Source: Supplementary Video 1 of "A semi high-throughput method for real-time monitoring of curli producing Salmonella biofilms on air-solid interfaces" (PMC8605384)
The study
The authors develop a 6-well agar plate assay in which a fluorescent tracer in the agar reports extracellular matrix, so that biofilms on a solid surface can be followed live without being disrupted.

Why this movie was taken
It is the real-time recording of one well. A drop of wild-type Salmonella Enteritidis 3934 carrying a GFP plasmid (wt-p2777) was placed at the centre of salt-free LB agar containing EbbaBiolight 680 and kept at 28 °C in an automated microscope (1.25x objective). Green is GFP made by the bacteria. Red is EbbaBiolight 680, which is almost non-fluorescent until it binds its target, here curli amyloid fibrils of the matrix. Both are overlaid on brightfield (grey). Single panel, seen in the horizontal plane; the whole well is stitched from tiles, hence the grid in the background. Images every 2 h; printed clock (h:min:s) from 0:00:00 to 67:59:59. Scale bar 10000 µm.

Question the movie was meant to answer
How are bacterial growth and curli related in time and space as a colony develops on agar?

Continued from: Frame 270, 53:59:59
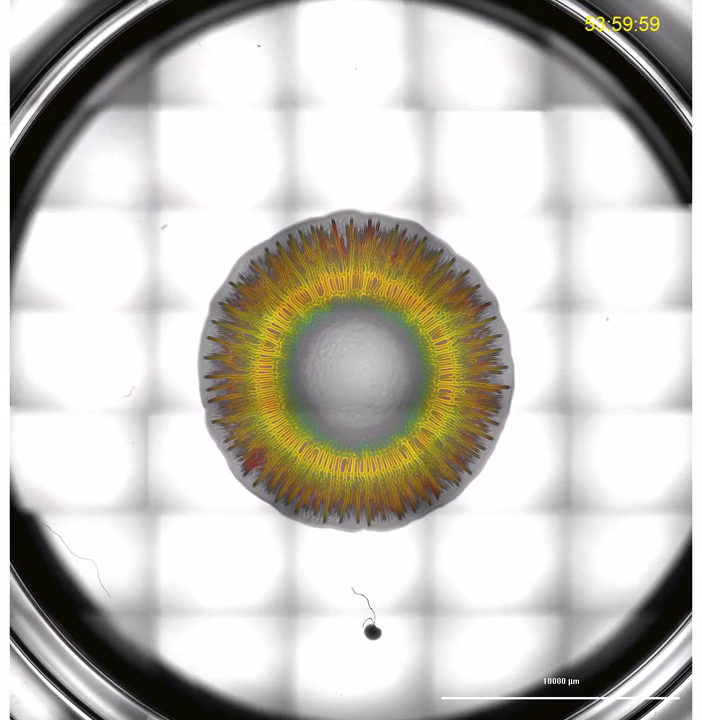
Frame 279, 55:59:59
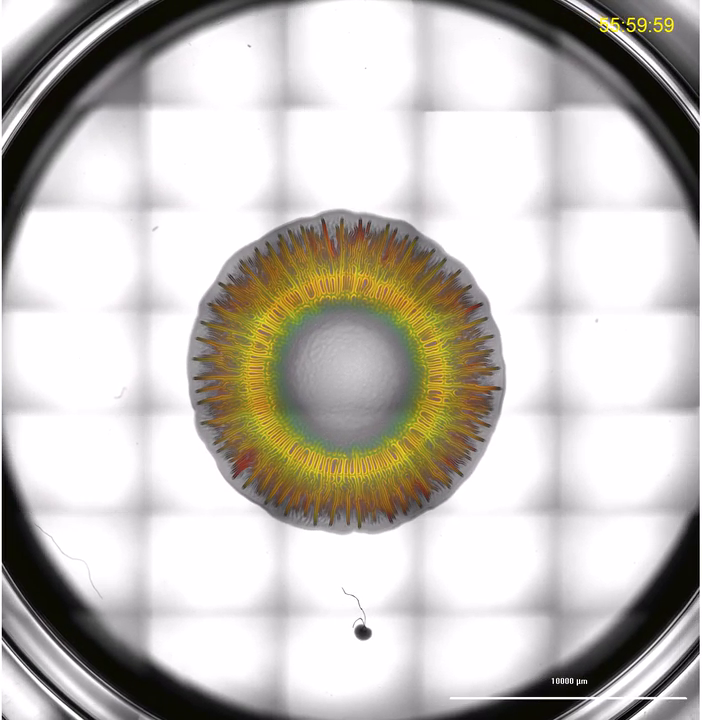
The younger fold zone keeps accumulating curli, but over these two hours the biofilm consolidates its existing pattern rather than starting a new phase. EbbaBiolight rises slightly along many outer folds and now reaches closer to some tips, including one short fold beside the edge that becomes clearly labelled with little GFP. Curli may therefore be catching up with folding as the front slows: probably tip cells now spend longer in the nutrient-poor, slow-growing state that favours CsgD before new biomass forms ahead of them. Most tips still stay dark, so the sequence of folding before strong curli signal holds.

The diameter grows from about 13.3 to 13.5 mm, a front speed near 40 µm per hour, so widespread curli has not stopped expansion. The EbbaBiolight-rich, GFP-poor cluster stays in the same place relative to its neighbouring folds, with the edge still lagging beside it, as expected if local differences are locked into a cohesive sheet. The first ring and the unfolded centre show no clear change.

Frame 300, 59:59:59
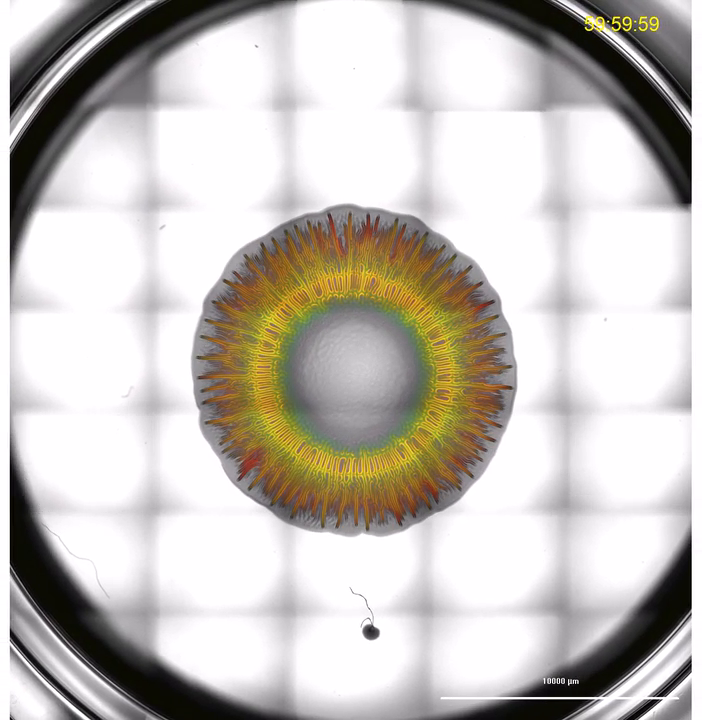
The biofilm keeps converting its younger folded zone into curli-rich matrix while still adding new cells at the rim. EbbaBiolight deepens steadily across the outer folds and reaches nearer to many tips, whereas GFP there rises only slightly, so curli is probably still being made, or still binding tracer, in cells whose net growth has slowed. Many outermost tips remain dark, which means strong curli signal still follows buckling. Fine, wavy wrinkles also appear in parts of the smooth margin between the long folds, with no label yet.

The earlier EbbaBiolight-rich, GFP-poor cluster intensifies in place, and several other strongly labelled patches also persist at their own folds. This stability suggests lasting local differences in cell state or lineage rather than passing fluctuations, though it does not reveal which.

The diameter grows from about 13.5 to 13.8 mm, a front speed near 30 µm per hour, slower than the 40 or so before, with a more lobed edge. Nutrient drawdown, drying agar or a stiffer sheet could each contribute. The first ring keeps its curli signal, but the GFP haze inside it keeps fading and the unfolded centre keeps clearing, so GFP and light-scattering material decline there while curli persists in the ring.

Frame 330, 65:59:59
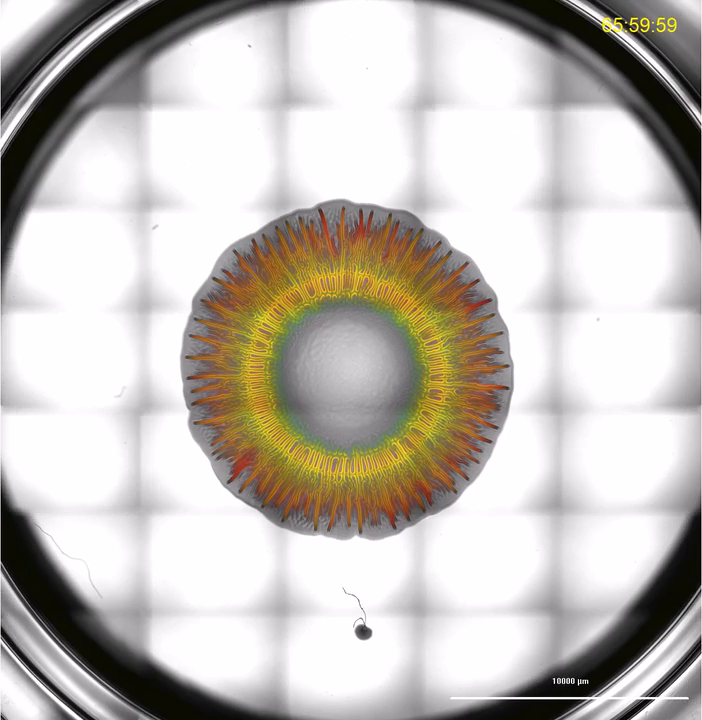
The biofilm keeps spreading at its reduced pace while its younger folds continue to mature into curli-rich matrix. The diameter grows from about 13.8 to 14.1 mm in six hours, a front speed near 30 µm per hour, so the slowdown holds without clearly deepening. The old ring stays in place, so new material still comes from the periphery.

EbbaBiolight deepens modestly in the outer folds, by under a tenth, most visibly along the short, GFP-poor fold beside the edge and in the other established patches, with little GFP gain. These sites keep their positions, so local differences persist as curli accumulates. The longest folds still end in dark, weakly labelled tips close to the front, and the faint fine wrinkles between them persist and extend through parts of the otherwise smooth margin. Buckling thus still precedes strong curli signal, even at this slower pace. The first ring's EbbaBiolight is steady and the centre remains unfolded and curli-poor. The GFP haze inside the ring has largely faded from its inner side and the centre is clearer still, consistent with cells there losing GFP, dying or thinning.

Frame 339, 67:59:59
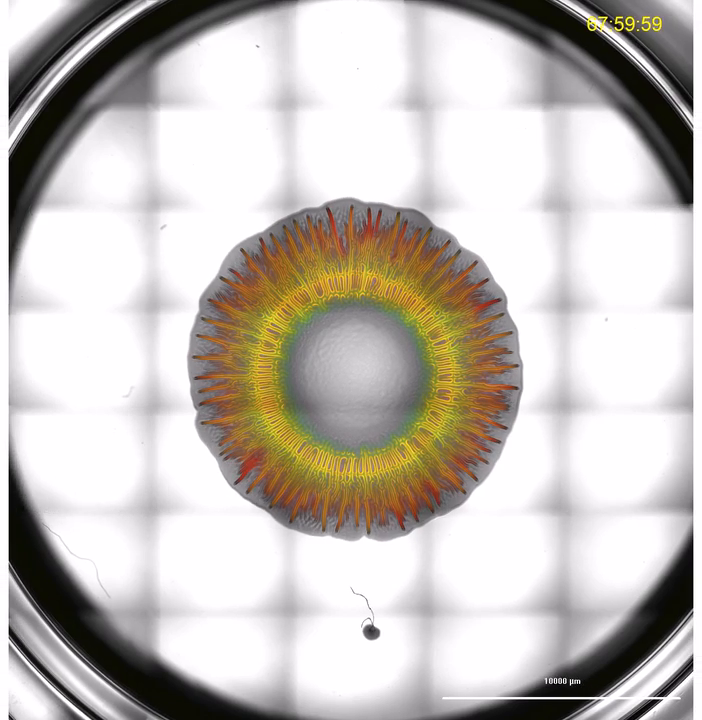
The biofilm changes little in these two hours: it ends the recording still creeping outward around a fixed, matrix-rich ring. The diameter grows from about 14.1 to 14.2 mm, a front speed near 25 µm per hour, close to measurement error but consistent with the slower late spread, probably from nutrient drawdown, drying or both. The same loops, fold tips and EbbaBiolight-rich, GFP-poor patches persist, and the apparent sideways shift of the colony is shared by the whole well. Any further EbbaBiolight gain is too small to call, so curli is either accumulating slowly or nearing what the probe can show.

Over the whole movie, spreading and GFP came first, then buckling, with EbbaBiolight first detected in the new folds. From about 30 h, detectable curli followed the front outward with a nearly constant delay of 10–11 h, while strong signal took longer and longer to develop in younger folds. Curli therefore follows growth locally, but the unfolded, curli-poor centre, which cleared and lost its surrounding GFP haze from about 40 h, shows that age alone does not trigger it. In Salmonella, curli production has been reported as essential for the radial structures (cited in PMC11305213); whether curli also contributes to the slowing is not shown here.

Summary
Salmonella grows from a drop into a surface biofilm by adding cells at its rim, while the biomass left behind folds and accumulates curli in place. The front is advancing by 2–4 h, and the diameter doubles from about 7.0 to 14.2 mm by 68 h. GFP becomes detectable at 8–10 h in a band near the old drop margin. That band buckles into radial folds by 14–16 h, probably because growth continues in a cohesive, agar-anchored layer. EbbaBiolight appears in the first folds at 16 h and marks a nearly continuous curli ring by 24 h, which levels off near 40 h. Meanwhile new folds extend outward and EbbaBiolight follows behind their tips, at first weaker than GFP. It rises steadily in all sectors, matches GFP across the outer zone at about 42 h and dominates it by 54 h, probably as slowing cells activate CsgD. The front slows from a peak near 100 to about 25–30 µm per hour, probably through nutrient drawdown or drying. The centre stays unfolded and without clear label; from about 40 h it clears and the GFP haze around it fades.

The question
Curli follows growth locally: cells spread first, then biomass buckles, and strong EbbaBiolight comes last. In the first ring, detectable GFP precedes EbbaBiolight by roughly 6–8 h (16 h frame), whereas buckling and EbbaBiolight appear within about 2 h of each other. From 30 h onward, EbbaBiolight becomes detectable 10–11 h after the front has passed a given place. Strong signal takes longer in younger folds: the outer zone has about a seventh of the first ring's EbbaBiolight at 40 h, half at 54 h and 70% at 68 h, while the rim is still advancing. Curli production and colony growth therefore coexist, in different zones. Age alone does not set curli, since the original centre never labels clearly.

The movie answers the question partly. Order and location are clear, but detection thresholds, fold thickness and GFP maturation affect the lags. Cause is not tested here, although curli production has been reported as essential for Salmonella's radial structures (cited in PMC11305213).

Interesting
The oldest, central cells remain unfolded and lack clear GFP or EbbaBiolight. From about 40 h the centre grows more transparent and the diffuse GFP haze just inside the first ring largely disappears, while the ring keeps its curli. The centre may be a thin, starved layer whose cells die or lose GFP, or a surface flattening as it dries. I am confident of the pattern but not the cause; sectioning for thickness, viability staining and a *csgD* reporter would test it.

Outer folds end with about 1.7 times as much EbbaBiolight as GFP on the display, against 1.25 in the first ring. Some patches stand out from about 46 h mainly because GFP is very low, not because curli comes earlier there. Slow growth, low oxygen or, in patches, plasmid loss could explain this. The ratio difference is clear, its origin uncertain. Picking cells to test plasmid retention, a chromosomal reporter and oxygen sensing would separate these; a curli mutant would check probe specificity.

The first ring's fine loops stay fixed at a spacing near 0.2 mm, whereas the late outer zone has about half as many long folds, over 0.5 mm apart, and a lobed edge. Folds may compete or merge as the layer thickens or stiffens. I am fairly sure of the wider spacing, less so of the mechanism. Fold tracking with height maps, in curli and cellulose mutants and on agars of different stiffness, would test it.

